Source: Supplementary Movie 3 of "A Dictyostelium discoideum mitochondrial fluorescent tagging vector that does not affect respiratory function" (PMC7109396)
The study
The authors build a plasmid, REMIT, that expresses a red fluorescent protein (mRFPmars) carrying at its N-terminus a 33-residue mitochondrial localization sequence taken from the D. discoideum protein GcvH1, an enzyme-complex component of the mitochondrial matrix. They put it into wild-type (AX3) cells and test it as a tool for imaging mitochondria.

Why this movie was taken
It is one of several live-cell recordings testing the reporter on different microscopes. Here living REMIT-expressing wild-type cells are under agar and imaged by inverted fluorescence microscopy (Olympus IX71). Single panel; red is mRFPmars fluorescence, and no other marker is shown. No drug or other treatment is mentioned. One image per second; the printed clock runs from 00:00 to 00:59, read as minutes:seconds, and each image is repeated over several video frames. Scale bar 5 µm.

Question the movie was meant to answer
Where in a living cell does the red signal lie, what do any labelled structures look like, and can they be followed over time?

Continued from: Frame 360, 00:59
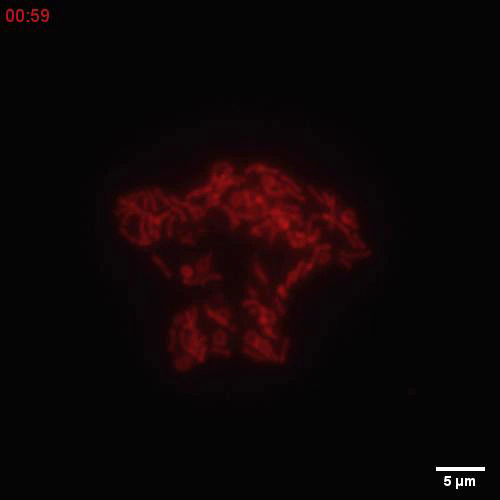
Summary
The Dictyostelium cell makes mRFPmars with a GcvH1 leader, which should send it through the import machinery into the mitochondrial matrix. The labelled organelles are short rods and curved tubules, crowded into lobes around a sparse centre (00:00). The lobes hold their places to within about 1 µm for the minute, while mitochondria inside them slide, pivot and change contacts every second or two; the fine pattern loses more than half its correlation within about 5 seconds. Files form and break by 00:02, 00:08 and 00:19, which fits separate organelles briefly aligned better than a fused network. In Dictyostelium, fission and fusion each occur about once a minute per cell (PMC3492061, PMC4801864), too rarely to explain most of these partings. A few mitochondria move in bursts: a rod leaves the left small lobe at 00:24–00:26 and returns by 00:30, another runs at 00:30–00:31 and is free by 00:33, and a thicker body exits at 00:43–00:45. These runs, then pauses, suggest motor transport on microtubules, though flow is possible. That thick body proves to be a cluster when it comes apart at 00:59. The signal falls steadily by about 43% over the minute, most likely from bleaching; the haze in the centre does not rise relative to the organelles, so no spread into the cytosol is visible.

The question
The movie answers it partly. The signal lies mainly in discrete rods, tubules and occasional rings, the rods about half a micrometre wide, from 00:00 to 00:59. The gaps hold a haze a quarter to a third as bright, probably mostly out-of-focus light, since in the authors' confocal recordings of the same reporter the gaps hold only about a tenth. Their shape and the targeting sequence indicate mitochondria, but no second mitochondrial marker confirms it, and no cell-edge or cytosolic marker allows leakage to be measured. Isolated organelles can be followed for seconds: the straight rod at 00:04–00:06, the exits at 00:30–00:31 and 00:43–00:45, and the hanging rod from 00:49 to 00:59. Crowded ones cannot, because they overlap, tilt out of focus and move too far between one-second images. Individual fusion and fission events therefore remain unproven.

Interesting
Mitochondria make bursts of roughly 1–2 µm per second, then stall or reverse (00:24–00:34, 00:43–00:45), while the hanging rod barely moves. Reported average mitochondrial speeds are only 0.11–0.17 µm/s (PMC4801864), but organelles in Dictyostelium can run at 1.4–2.8 µm/s and microtubules themselves sweep at about 1 µm/s (PMC7140473). This could mean motor runs alternating with tethering, or mitochondria carried by moving microtubules. I am moderately confident of the bursts, less of the cause. Faster imaging with labelled tubulin and a microtubule-depolymerising drug would test it.

The path between the large lobe and the right small lobe repeatedly fills and empties (00:00–00:02, 00:51–00:52, 00:57–00:59). It may be a stable microtubule track or a narrow cytoplasmic corridor; the repetition is fairly clear, the explanation a guess. Labelling microtubules and cytosol together would separate these.

Rings about 1 µm across appear. Most are brief, but in the left small lobe one lasts from 00:00 to about 00:17 and another from 00:26 to 00:40. They may be bent mitochondria, rods around vesicles, or a response to light or compression; the first is there from the start, so the recording light alone is unlikely to have caused it. I am fairly sure of the outlines, unsure of their nature. Confocal stacks with vesicle and membrane-potential markers, at varied light doses, would help; photoactivating matrix protein would test whether the rods share one matrix.

